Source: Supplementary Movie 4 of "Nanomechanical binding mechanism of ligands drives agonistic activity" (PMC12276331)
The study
The authors use single-molecule force spectroscopy and high-speed atomic force microscopy (HS-AFM) to compare how subclasses of the anti-human CD40 antibody ChiLob 7/4 and the natural ligand CD40L interact with the receptor CD40.

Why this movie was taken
It is one of several HS-AFM recordings of antibody mixed with receptor. Purified hIgG2B, the most rigid subclass tested, was pre-mixed with the soluble extracellular part of human CD40 (which can be single or in assemblies), put on mica and imaged in buffer. There are no cells and no fluorescence; in AFM, brightness normally reports height. Single panel. The authors drew a Y-shaped outline on the antibody (one Fc region, two Fab arms); one end carries a white dot and two carry magenta squares, probably Fc and Fabs, but this is not stated. Dashed circles are the authors' annotation of the CD40 binding state: purple for one arm, magenta for both, white for unbound. Printed clock 0.000 to 13.299 s, 40 frames, about 0.34 s apart. Scale bar 10 nm.

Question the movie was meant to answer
How do the antibody and CD40 behave relative to each other over time?

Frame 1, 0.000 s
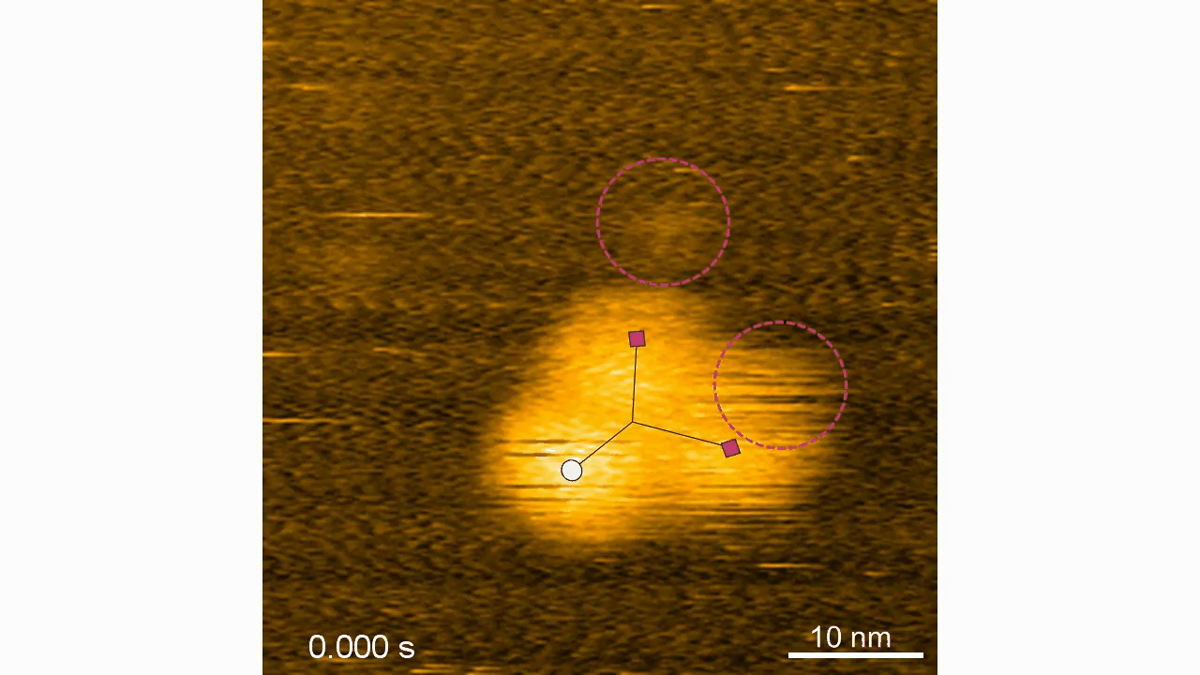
CD40 is a TNF-receptor-family protein on B cells and dendritic cells. It signals when its extracellular domains are clustered, normally by trimeric CD40L, which brings together the cytoplasmic tails that recruit TRAF adaptors. An agonist antibody such as ChiLob 7/4 must achieve this clustering with two Fab arms. In other work, the hIgG2B form, whose rearranged hinge disulfides hold the Fabs in a compact, restrained arrangement, was a strong agonist, so arm flexibility seems to matter. Here only the binding step can be probed: one antibody and soluble CD40 ectodomain on mica, with no membrane or signalling, followed to see whether each arm keeps its receptor.

At the start, the authors score both arms as occupied. The antibody lies as a three-lobed body roughly 25 nm across, tallest at the lobe that is probably the Fc, with the presumed Fabs splayed apart. The evidence for CD40 is uneven. Beside one Fab, material adjoining the arm is broken into streaks, probably because it moves between scan lines, though tip disturbance could do the same. Beyond the other Fab there is only a faint, low patch, separated from the arm by a dim gap. A thin, mobile ectodomain could look like this, but this frame alone does not prove attachment.

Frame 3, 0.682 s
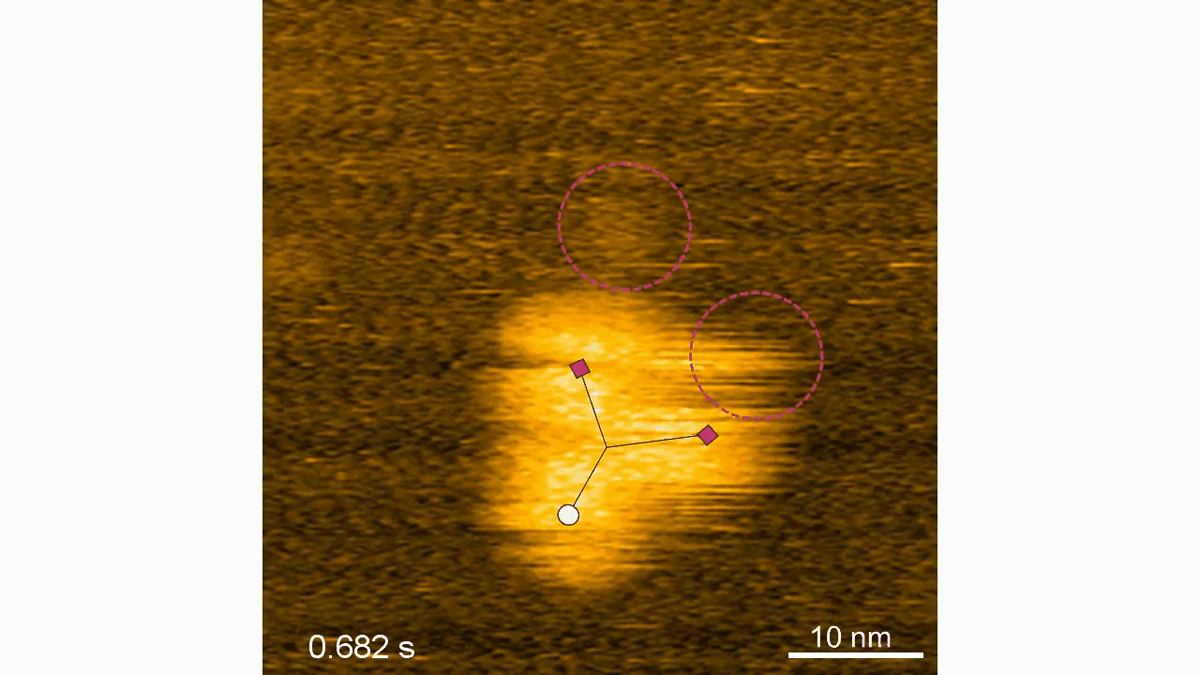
The antibody holds its pose through 0.341 s, then by 0.682 s has pivoted on mica by roughly 20°, still splayed into three lobes. Faint texture on the bare mica shifts by about 3.5 nm over the same interval, so part of the apparent movement is scan drift. Allowing for this, the presumed Fc end swings about 4 nm while the hinge moves about 2 nm. The molecule is probably held by weak, breakable contacts, some of which let go. A tip nudge could also do this, and breaks between scan lines mean some of the shape change may be motion during the scan. The drawn Y turns as a unit, but its fixed outline cannot itself demonstrate hinge rigidity.

The authors still score both arms as bound. Streaked material stays beside one Fab after the turn, which favours a mobile CD40 tethered there, although the neighbouring antibody edge is streaked too. Beyond the other Fab, the faint patch keeps its place on the mica while the antibody turns, and the gap persists. It is therefore probably held by the surface, not carried stiffly by the arm. If it is CD40, it is an adsorbed receptor that the Fab must reach, and a link between them remains unproven. Height is now spread more evenly, weakening its use for identifying the Fc.

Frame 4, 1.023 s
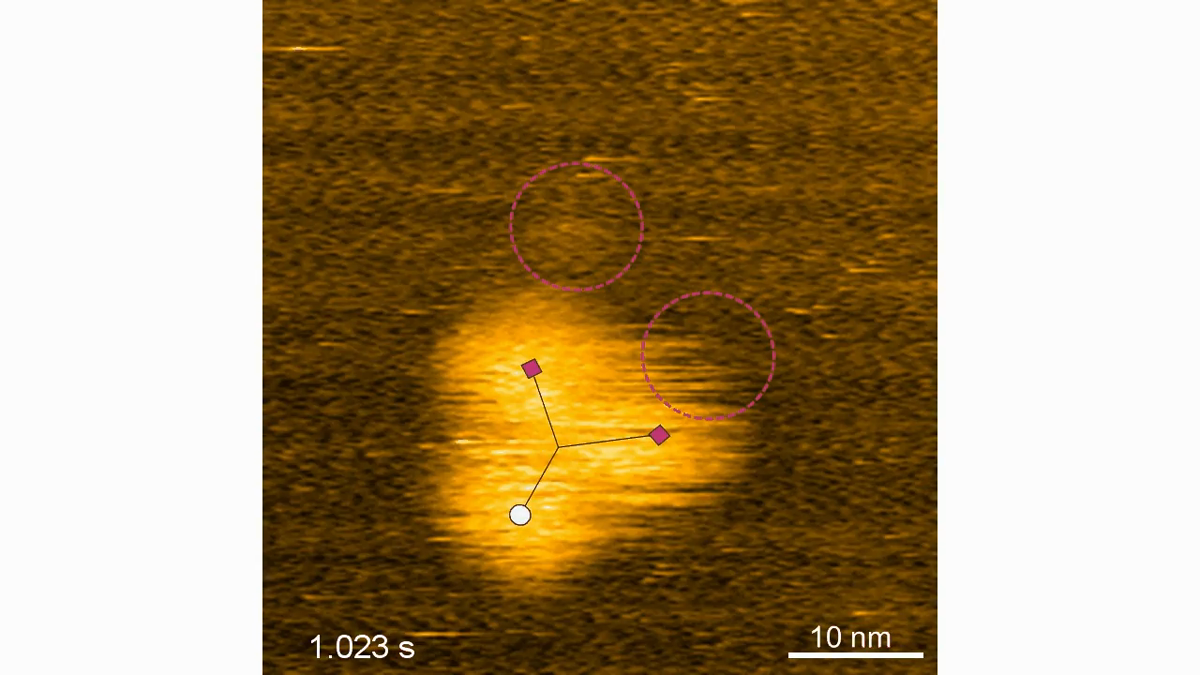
The antibody stays where it is on mica: its apparent 3.5 nm sideways slide is scan drift, because faint texture on the bare mica shifts by nearly the same distance in the same direction. It shows no clear further turn and keeps its three-lobed splay. Its outline is smoother than at 0.682 s, without the breaks between scan lines, so its contacts probably re-formed after the pivot and it was steadier during this scan.

The faint patch beyond one Fab shifts with the mica too, keeping its place on the surface and its dim gap. This shared shift therefore says nothing about a tether to the antibody. Beside the other Fab, the streaked material is lower and sparser, reaching less far out. A bound CD40 swinging on the arm or lifting from mica could do this, as could partial loss. The authors still score both arms as bound, and one weaker scan does not show release.

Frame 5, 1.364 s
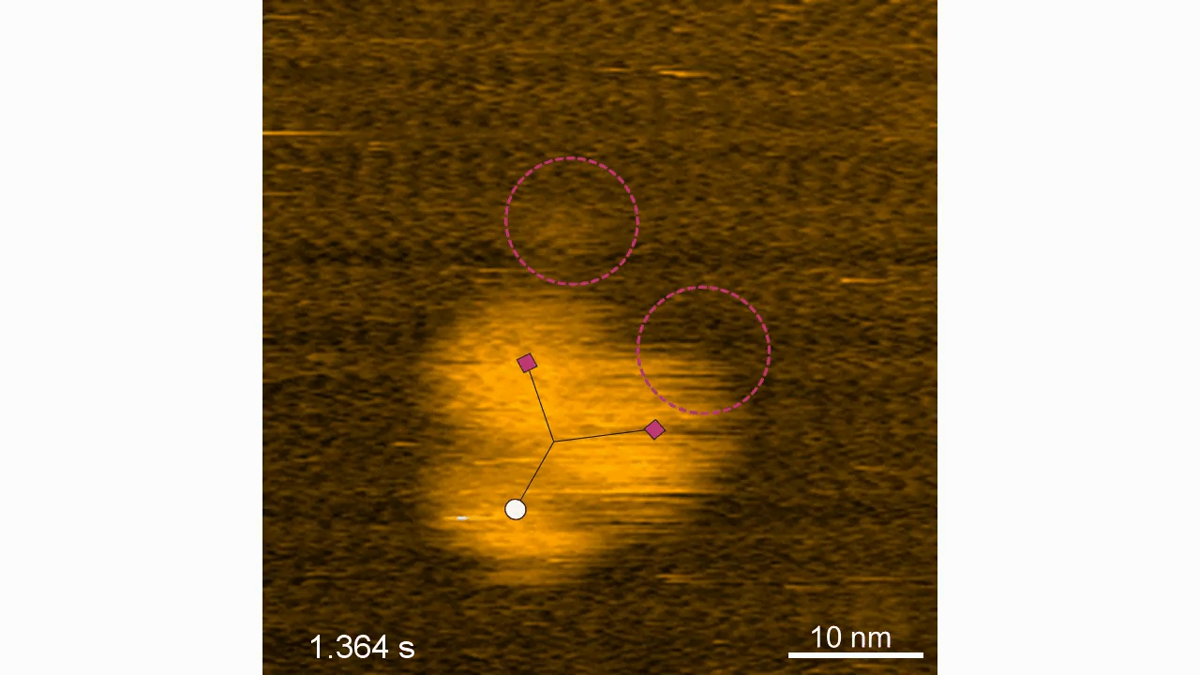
The antibody is nearly at rest, moving only about half a nanometre with its three-lobed splay and orientation kept, so its contacts with mica probably held through this interval. The whole molecule looks lower, but a single very tall spike beside the presumed Fc may have stretched the height scale, so this need not mean it flattened. A shallow waist now separates the presumed Fc from the neighbouring Fab more clearly, which could be a small hinge adjustment or just the change in contrast.

Beside the other Fab, the streaked material persists and is somewhat fuller close to the arm, with a thin dim band between the two. This weakens the idea that CD40 was being lost at 1.023 s and fits a receptor still tethered and moving, though a restless Fab edge could streak similarly. The low patch beyond the first Fab also stays put across its gap; with so little antibody movement, this cannot test attachment. The authors still score both arms as bound.

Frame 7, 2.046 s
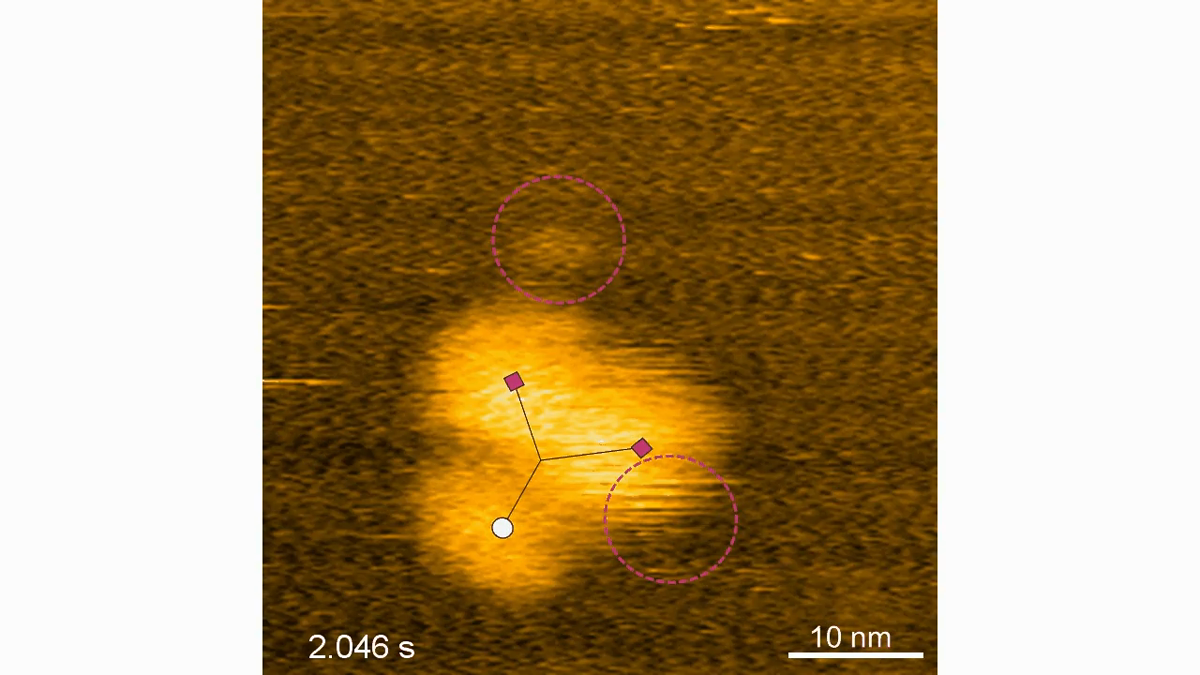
The antibody keeps its splay and its place on mica, while the authors move one proposed CD40 from the side of its Fab that faces the other Fab to the side that faces the Fc. The reassignment is made by 1.705 s and kept at 2.046 s, and both arms are still scored as bound. A CD40 held at the Fab tip could swing across in under one frame interval. However, streaks were already present on the Fc-facing side at 1.364 s and some remain on the original side, so the crossing itself is not resolved. This weakens my earlier reading of the original streaks as a tethered receptor: a restless Fab could fray along both edges.

The low patch beyond the first Fab stands out better and stays fixed on the mica, with its gap unchanged. The roughly 1 nm of movement it shares with the antibody is again scan drift, so it does not test attachment. The Fabs and their junction now stand higher than the presumed Fc, with a clearer notch between lobes. The Fabs may have lifted or tilted on mica, so height still cannot identify the Fc.

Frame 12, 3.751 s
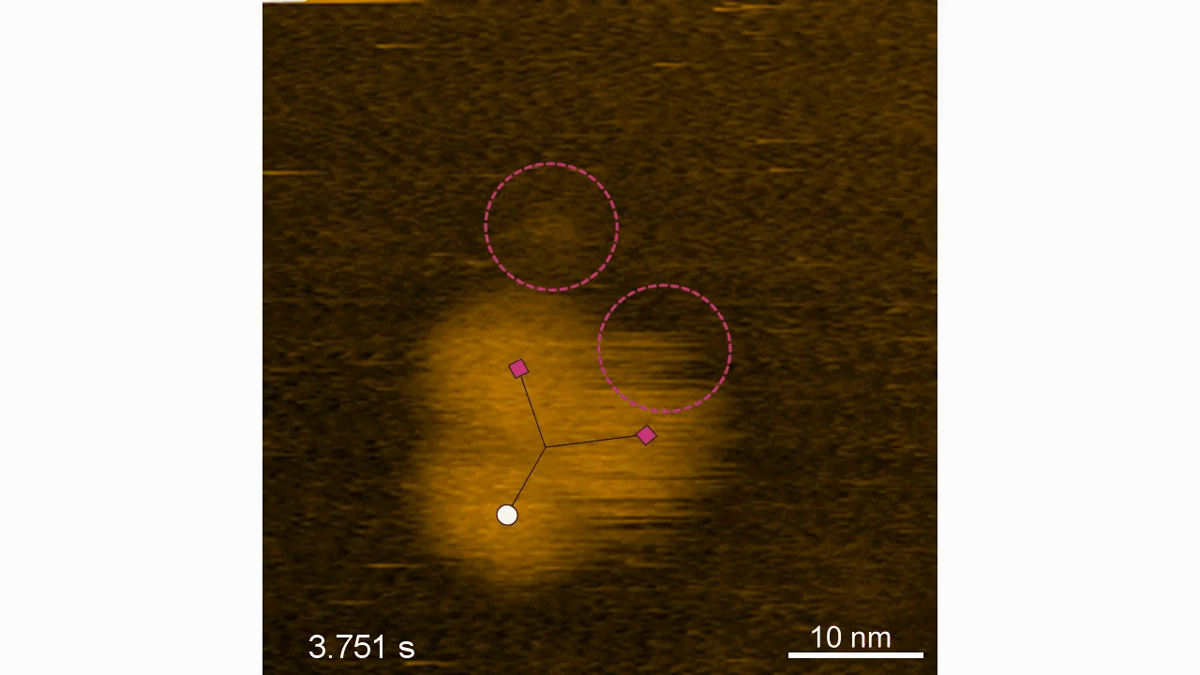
The antibody holds its place while the Fab with the disputed CD40 stays restless. The authors return that receptor to the side facing the other Fab by 2.728 s and keep it there, with both arms still scored as bound. CD40 could be swinging back on its tether, but streaks occur on both sides of this Fab throughout. As the label switches, the streaked zone facing the Fc fills into a more continuous lobe, as though the Fab itself had moved a few nanometres toward the Fc. Flexing or rolling of the Fab, with or without CD40, is therefore at least as likely as a receptor crossing.

The Fc–Fab notch is shallower. The Fc lobe regained height by 2.387 s and dipped only briefly again at 3.069 s, so the earlier Fab-high profile was transient. The low patch beyond the first Fab persists at the same spot on the mica. Its last shift, about 1.5 nm, is shared by the bare mica as well as the antibody, which makes it scan drift. The final dimming is probably height rescaling by a very tall signal at the scan edge, not flattening.

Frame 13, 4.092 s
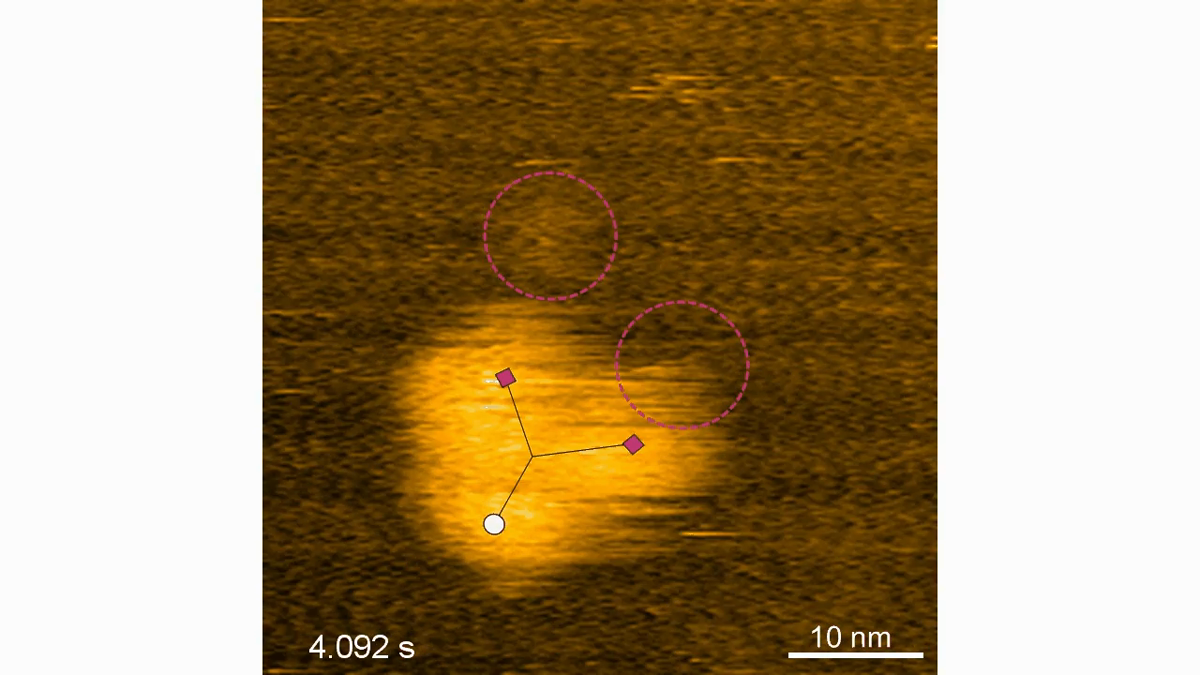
The antibody keeps its orientation and three-lobed splay, but its arms shift. The first Fab's end draws back by about 1 nm from the low patch while still scored as bound. Its whole body moves less than 1 nm on mica, so most contacts probably held. The recovered height contrast of antibody and bare mica together supports the earlier view that the dimming at 3.751 s was height rescaling, not flattening.

The restless Fab changes most. Its Fc-facing lobe breaks up and recedes, partly reopening the notch toward the Fc, while the outermost streaks facing the other Fab also thin, leaving a fuller band closer to the arm. The Fab has probably flexed or rolled back. A tethered CD40 drawing in could contribute, but no separate receptor is resolved, although the authors move its marker about 2 nm outward relative to the arm.

The low patch beyond the first Fab looks diffuse but keeps its height and its place on the mica, so the gap widens because the arm moves, not the patch. The authors still score both arms as bound.

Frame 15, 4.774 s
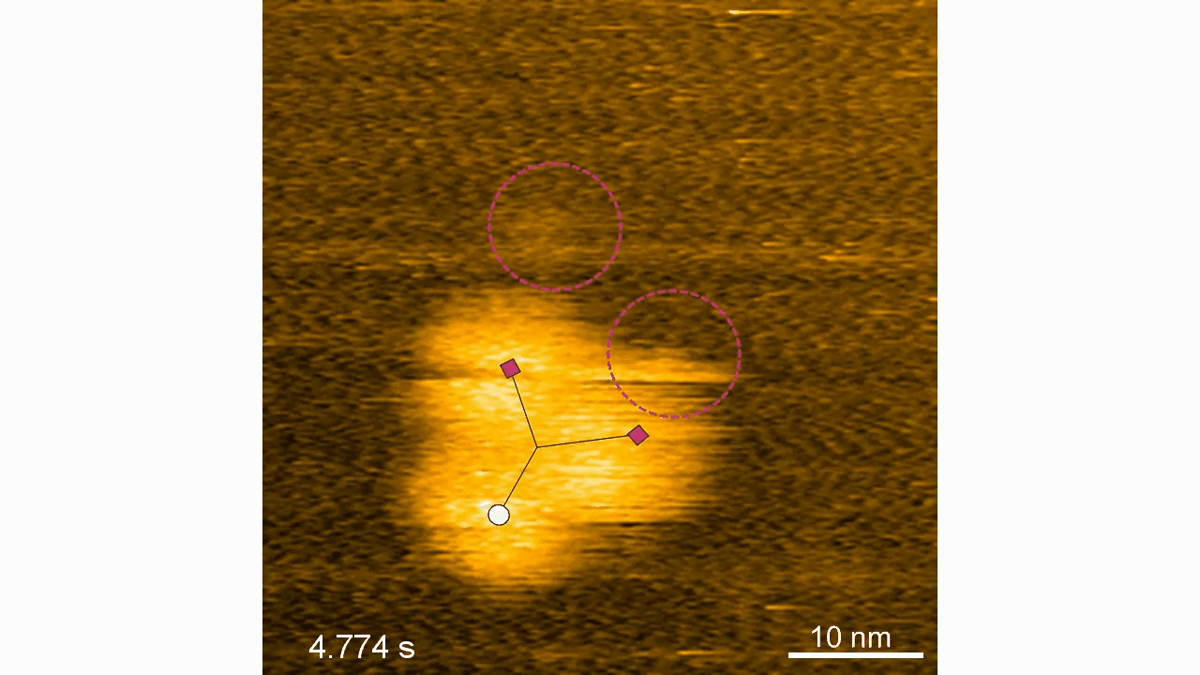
The antibody stays on mica with its three lobes splayed and its first Fab reaching out again toward the low patch, by about 1 nm. At 4.433 s the lobes separate cleanly, with a notch between the first Fab and the presumed Fc, so the molecule was probably steadier then. By 4.774 s the first Fab's outline breaks abruptly, and the streaks between the Fabs break at nearly the same scan line. One small jump of the antibody, or a tip disturbance, would explain both.

Those streaks now form a fuller finger inside the authors' second circle, continuous with the first Fab's side. A CD40 held between the arms could produce this, but the shared break means the finger is not independent evidence of a receptor. The restless Fab refills toward the Fc, reversing its retreat at 4.092 s, as expected if it rocks back and forth.

The faint patch beyond the first Fab persists across its gap, at the same place on the mica. The arm's small advance and retreat happen without it, as expected for a receptor, or other material, held by the surface. Both arms remain scored as bound.

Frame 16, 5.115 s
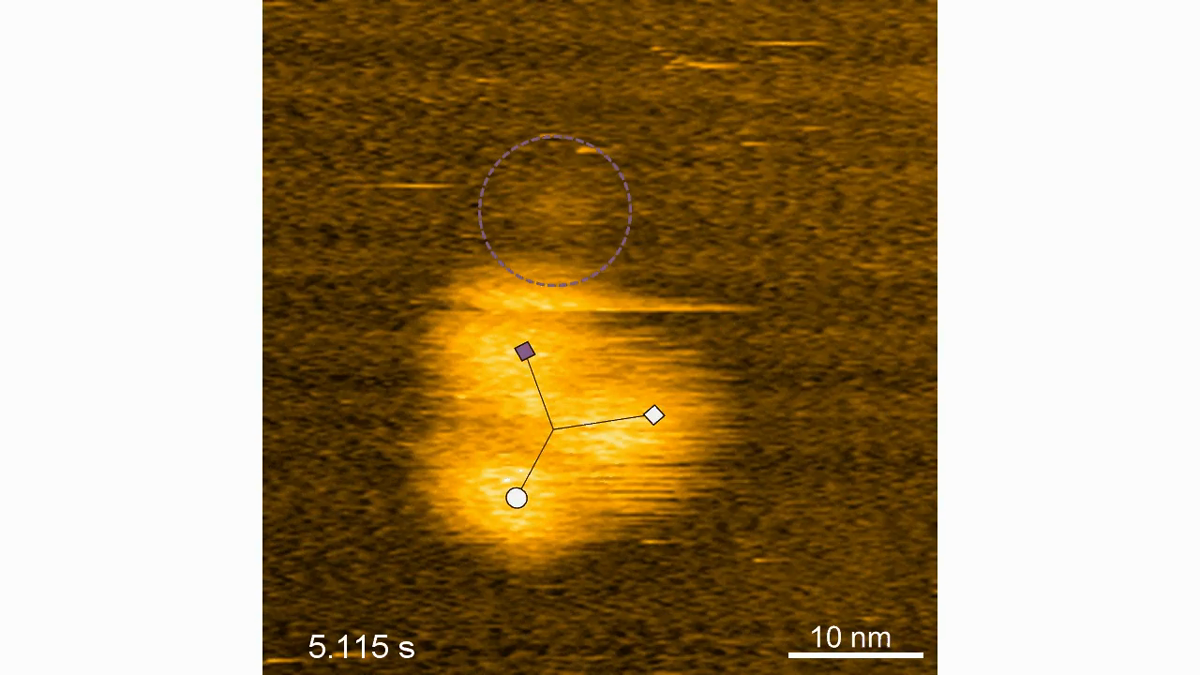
The authors now score the restless Fab as having let go of CD40, the first change in binding state in this movie, leaving one arm bound. The fuller finger between the Fabs has gone, leaving thinner, broken streaks and one narrow line running out from beside the first Fab. A receptor detaching and leaving the mica, or moving too fast to trace, would fit. The line could be material caught briefly by the tip, which might also have helped pull CD40 off. Yet this Fab still streaks on both sides while scored empty, which supports Fab motion as a source of the earlier streaks, so release is inferred rather than resolved.

The antibody keeps its place on mica, its orientation and its splay, so losing CD40, if it did, caused no obvious collapse of the arms. Its apparent 2 nm shift is scan drift, shared by the bare mica. The low patch beyond the first Fab also stays fixed on the mica. It remains faint and separated by the gap, slightly narrowed where the first Fab's edge bulges near the narrow line.

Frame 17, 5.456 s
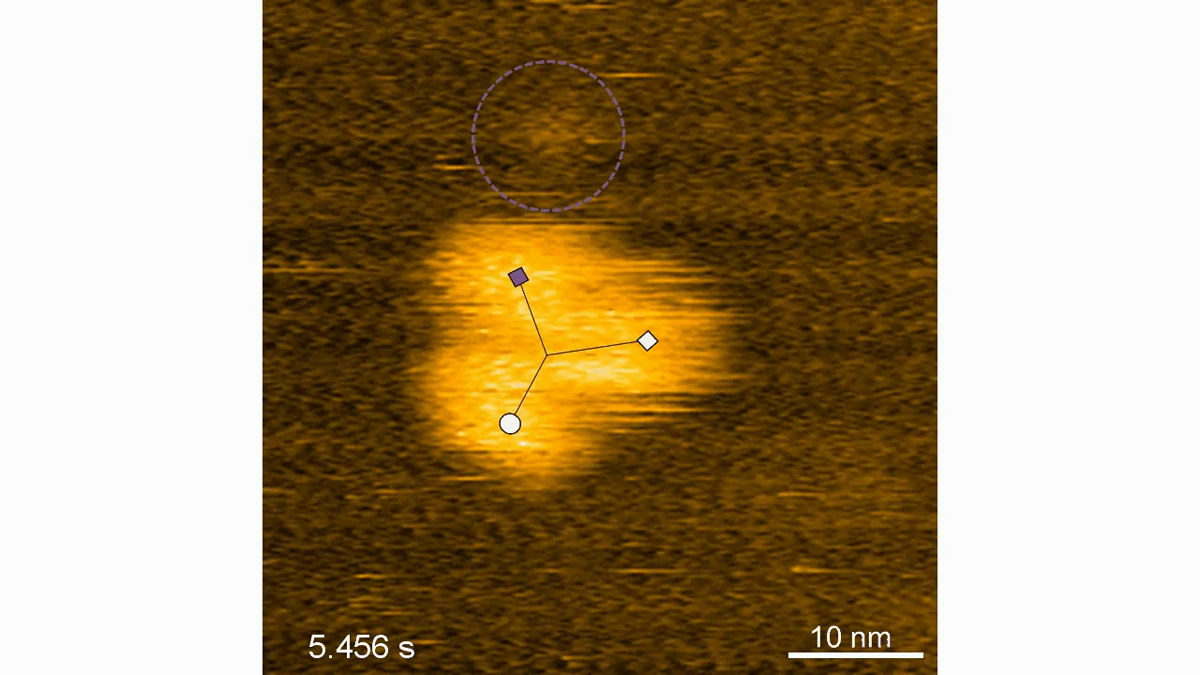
The antibody makes no real slide here, although its image moves about 5.5 nm toward the side of its first Fab. Faint texture on the bare mica moves the same distance in the same direction, so the whole scan drifted or was recentred. The low patch beyond the first Fab moves with the mica too. This shared displacement therefore cannot distinguish a tethered CD40 from one adsorbed beside the antibody or from an unrelated contaminant. What does change is the arm: the first Fab's outer edge draws back by roughly 2 nm, widening the gap to the patch, while this arm is still scored as bound. Part of that change may be the loss of the bulge seen at 5.115 s.

The authors still score the other Fab as empty, yet it streaks along both edges, with the streaks facing the first Fab now longer. This supports motion of the Fab itself, although unresolved CD40 nearby is not excluded. The narrow line seen at 5.115 s has gone, so it was transient, as expected for briefly caught material or a tip disturbance. No rebinding is visible.

